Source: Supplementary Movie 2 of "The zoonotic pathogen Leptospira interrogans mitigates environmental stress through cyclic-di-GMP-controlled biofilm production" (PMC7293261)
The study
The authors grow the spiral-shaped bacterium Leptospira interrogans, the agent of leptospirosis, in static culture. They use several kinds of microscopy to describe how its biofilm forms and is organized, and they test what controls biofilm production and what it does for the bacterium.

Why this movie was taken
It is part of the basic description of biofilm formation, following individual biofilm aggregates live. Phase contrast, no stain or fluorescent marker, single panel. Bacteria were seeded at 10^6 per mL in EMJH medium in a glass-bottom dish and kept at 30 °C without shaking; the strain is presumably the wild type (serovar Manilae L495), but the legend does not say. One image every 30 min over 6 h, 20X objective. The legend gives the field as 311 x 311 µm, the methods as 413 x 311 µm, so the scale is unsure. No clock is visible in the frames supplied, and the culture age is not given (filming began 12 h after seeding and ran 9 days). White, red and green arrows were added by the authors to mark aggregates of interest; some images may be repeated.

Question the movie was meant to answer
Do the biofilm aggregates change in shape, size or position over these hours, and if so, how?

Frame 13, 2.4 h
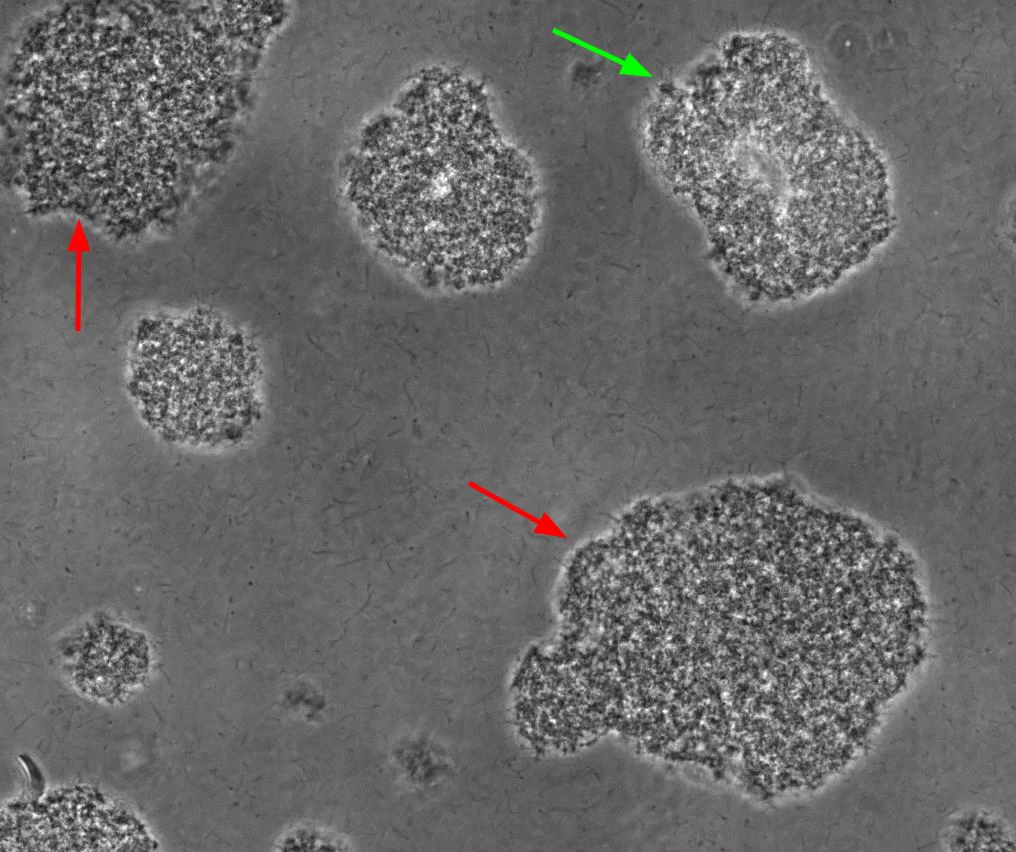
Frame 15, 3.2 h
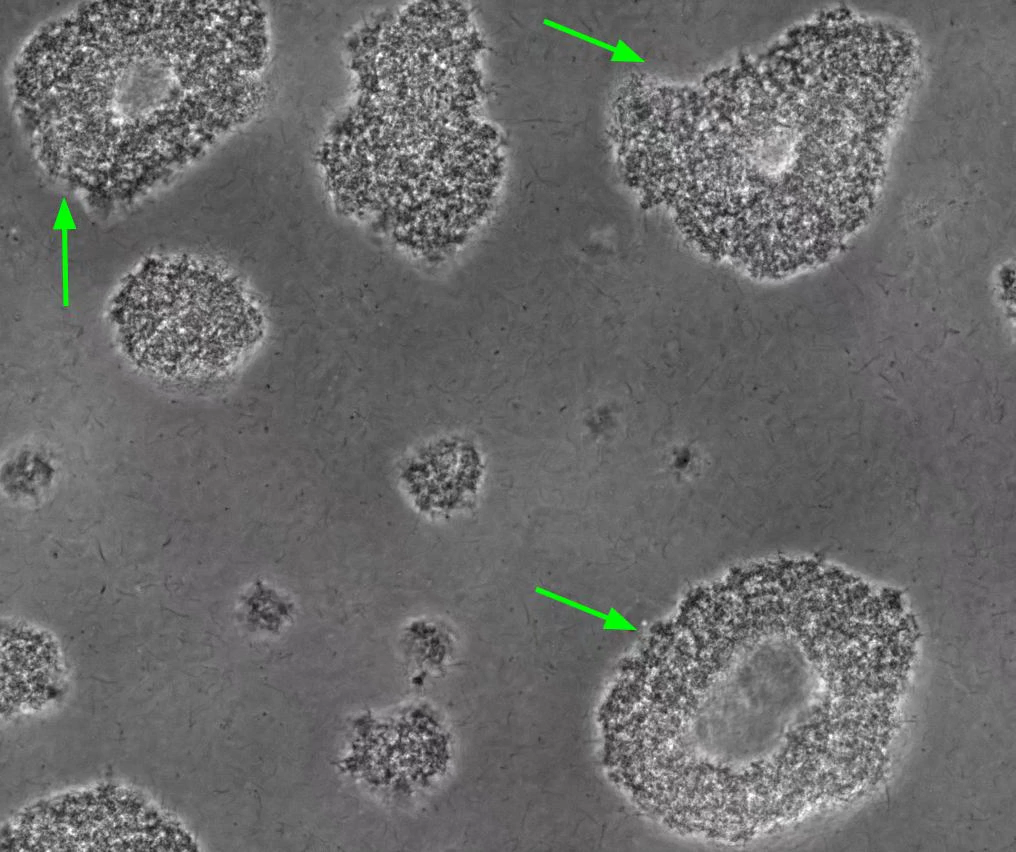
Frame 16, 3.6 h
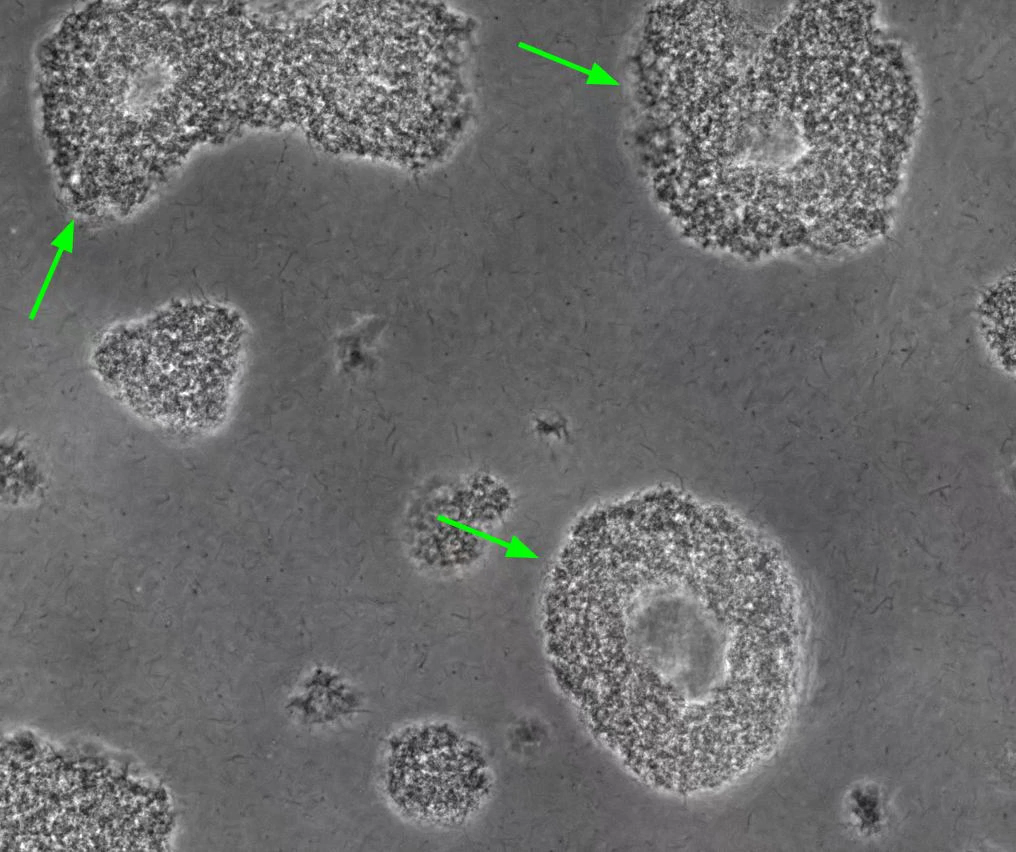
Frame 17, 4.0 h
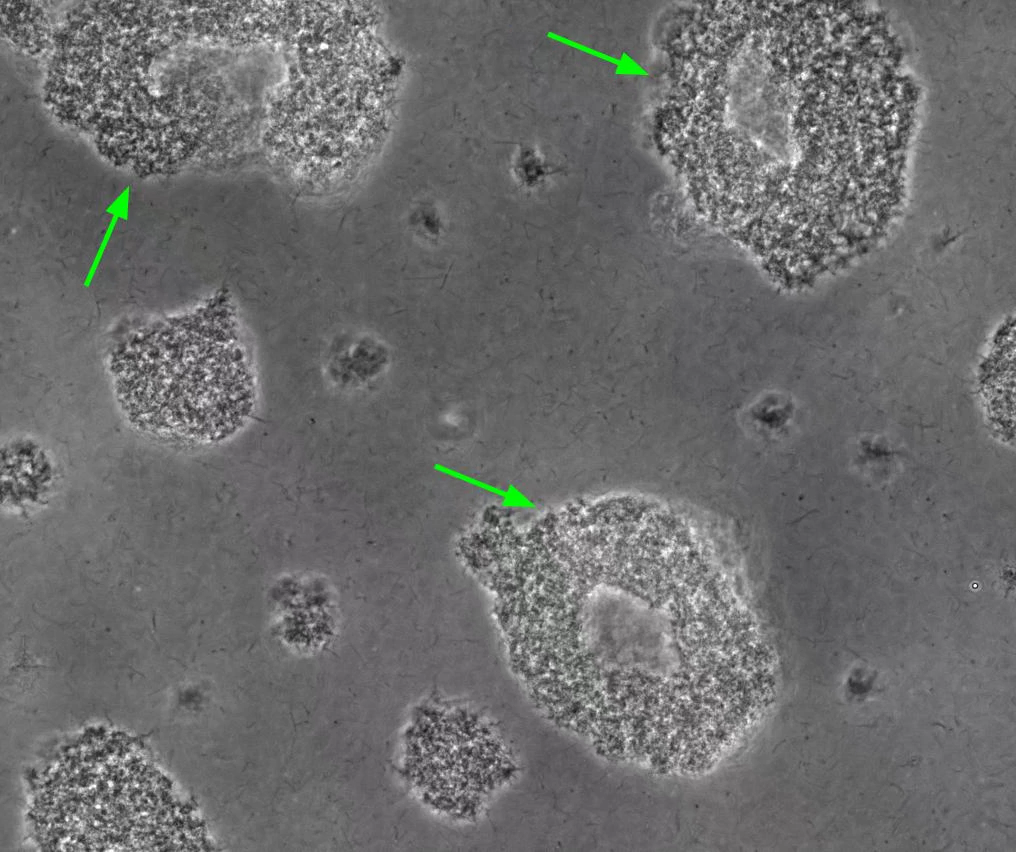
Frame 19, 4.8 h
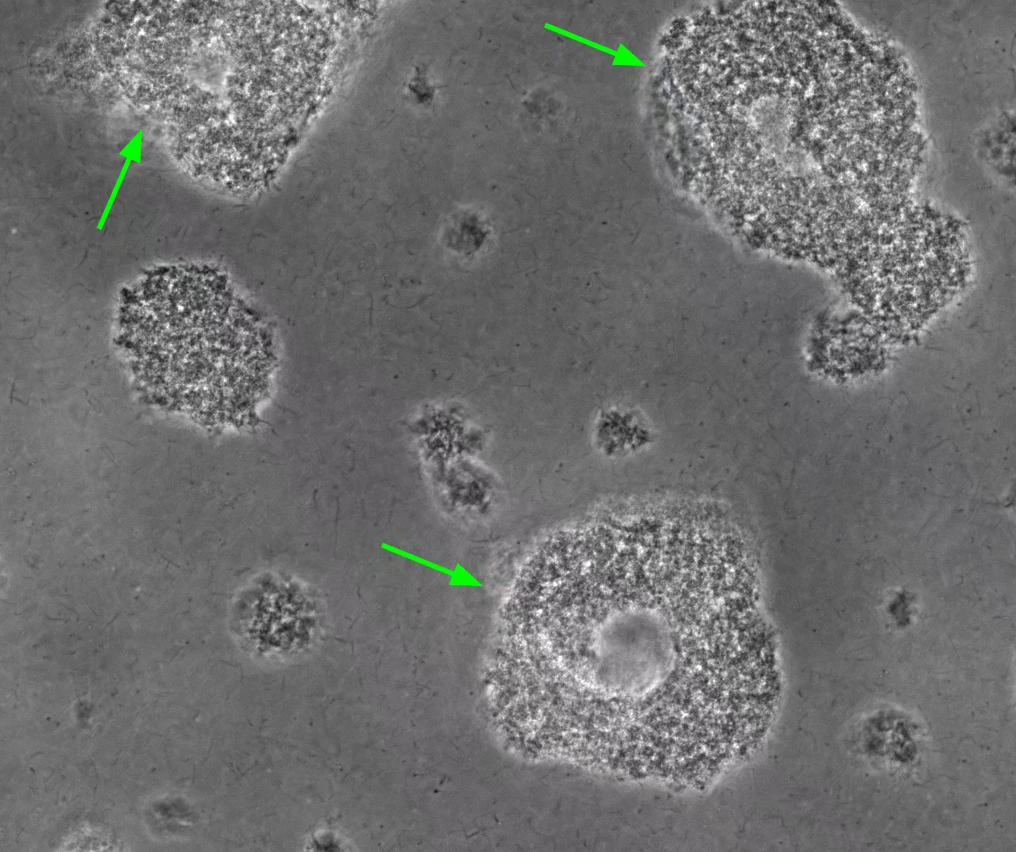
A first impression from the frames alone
Spread first, then hollow: the same order appears to occur twice in one aggregate. Seen: the aggregate broadens, darkens and becomes sharp-edged at frame 13, then opens a cavity at frame 14. It contracts and becomes hazy-edged over frames 15-19. At frame 20 the body again broadens, darkens and sharpens, and the existing cavity then enlarges clearly at frames 21 and 22, after staying small and nearly constant at frames 18-20. The notes stressed that no contraction followed the second spreading, but the cavity did respond, again about one interval later. Inference: the aggregate may be an active, cohesive drop that repeatedly wets and dewets the glass, or cavity size may readjust after the mass spreads or gains cells. Two cycles in one aggregate do not establish an oscillation, and added partners confound the second.

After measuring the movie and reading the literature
A clump's central hole reopens after growth
In one movie, large crawling clumps of Leptospira bacteria opened or widened a central hole one image after their footprint grew in 8 of 11 cases, and one clump did so twice, the second time while neighbours were joining it.

What could not be tested comes first. There are no height data, and no isolated, fully visible aggregate reopens an existing cavity, so the cause stays open. The second movie does not confirm the lag: rho 0.31, n=14, p=0.13.

Leptospira aggregates here crawl, collide and merge. The authors already report that an aggregate spreads, forms a ring and contracts, and plot its perimeter. The question is whether one aggregate does this twice.

The order is there. The lower aggregate's outline rises from 60.9 to 100.9 kpx at frame 13 as the body darkens; an 11.1 kpx cavity is present at frame 14. Both shrink, to about 65 and 3.6 kpx by frame 17. At frame 20 the outline jumps from 70.2 to 96.3 kpx and the body darkens again, with the cavity still 4.1 kpx; it is 9.0 and 9.7 kpx at frames 21 and 22. An intact neighbour neither grows nor darkens at frame 20, so focus is not the cause. Edge sharpening is not well supported.

Counting every tracked body, a growth step of at least 10% was followed by cavity gain in 8 of 11 cases for large bodies, against 3 of 11 when area was steady and 1 of 8 after shrinkage; small bodies gave 0 of 11. These events come from three aggregates and most touch a frame edge. Against the claim, the lower aggregate grew 22% alone at frames 11-12 and no cavity followed in the next image. Within the three aggregates the lag-1 correlation is 0.80, n=24, and it survives a circular-shift null, p=0.0014.

What does it mean? The first spread exceeds its absorbed neighbour by 38%, so the aggregate itself widened. The second exceeds visible partners by 19% at most, because part is a hazy streak and an incoming body, and the cavity then stretches toward the joining partner. Pull or flow from merging is therefore a serious rival. A second contraction is undecided: opened area falls or rises with the opening size. I favour a response of large aggregates to gained footprint over a spontaneous cycle.

'Dewetting' is only an analogy: the cavity is brighter and rougher than open background, so it may be roofed.

New relative to the source is the renewed widening and its timing; I did not find it in the paper's Figs 1-2, Supplementary Fig. 1 or in searches. Moving, merging microcolonies and holes in motile layers are known. Confocal imaging every few minutes of isolated versus merging aggregates would decide.

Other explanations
(1) Passive merging geometry or pull by a partner: in frames 20-22 the cavity's tail points at the neck where the partner joins. About 28% for the second enlargement; it does not explain the first, central cavity well.
(2) Spontaneous oscillation (repeated wetting/dewetting): about 7%; fewer than two cycles, no clear second contraction.
(3) Focus artefact: <3%.
(4) Cell escape from the centre: about 2%; the cavity narrows again with the body retained.
Separate from timing: the cavity is rougher (5.4-7.3 against 3.3-3.4) and 8-34 grey levels brighter than background, so it may be roofed or contain residue; literal dewetting to bare glass is not shown.

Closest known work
Nearest, opened: PMC7293261 (source). Same: spread, ring, contraction once per aggregate. Left as new: the cavity widens again after a second gain in footprint, and the lag count.
PMC8481357 (Flavobacterium johnsoniae, opened by keyword): motile microcolonies that merge; no hollow/reopen cycle in the passages returned.
PMC11754464 (Myxococcus xanthus, opened by keyword): holes in thin motile layers at -1/2 defects; not thick aggregates or reopening.
PMC11442865 (L. interrogans biofilm transcriptome, opened by keyword): coalescence; no ring dynamics in the passages returned.
Abstract or opening only: PMC10008632 (contractile hole in smooth muscle sheets), PMC8609355 (V. cholerae voids), PMC10746223 (P. aeruginosa dispersion voids).

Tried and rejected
Repeated frames (none). Focus. Partner area alone (not for frame 13, partly for frame 20). Threshold dependence (lag and counts hold). Only the two headline events (rho 0.71-0.79, n=8 without them; other two aggregates 0.72, n=14). Slow trends. Movie 1 as replication (not significant). Any growth suffices: rejected, small bodies 0 of 11. Sustained oscillation: not demonstrated.

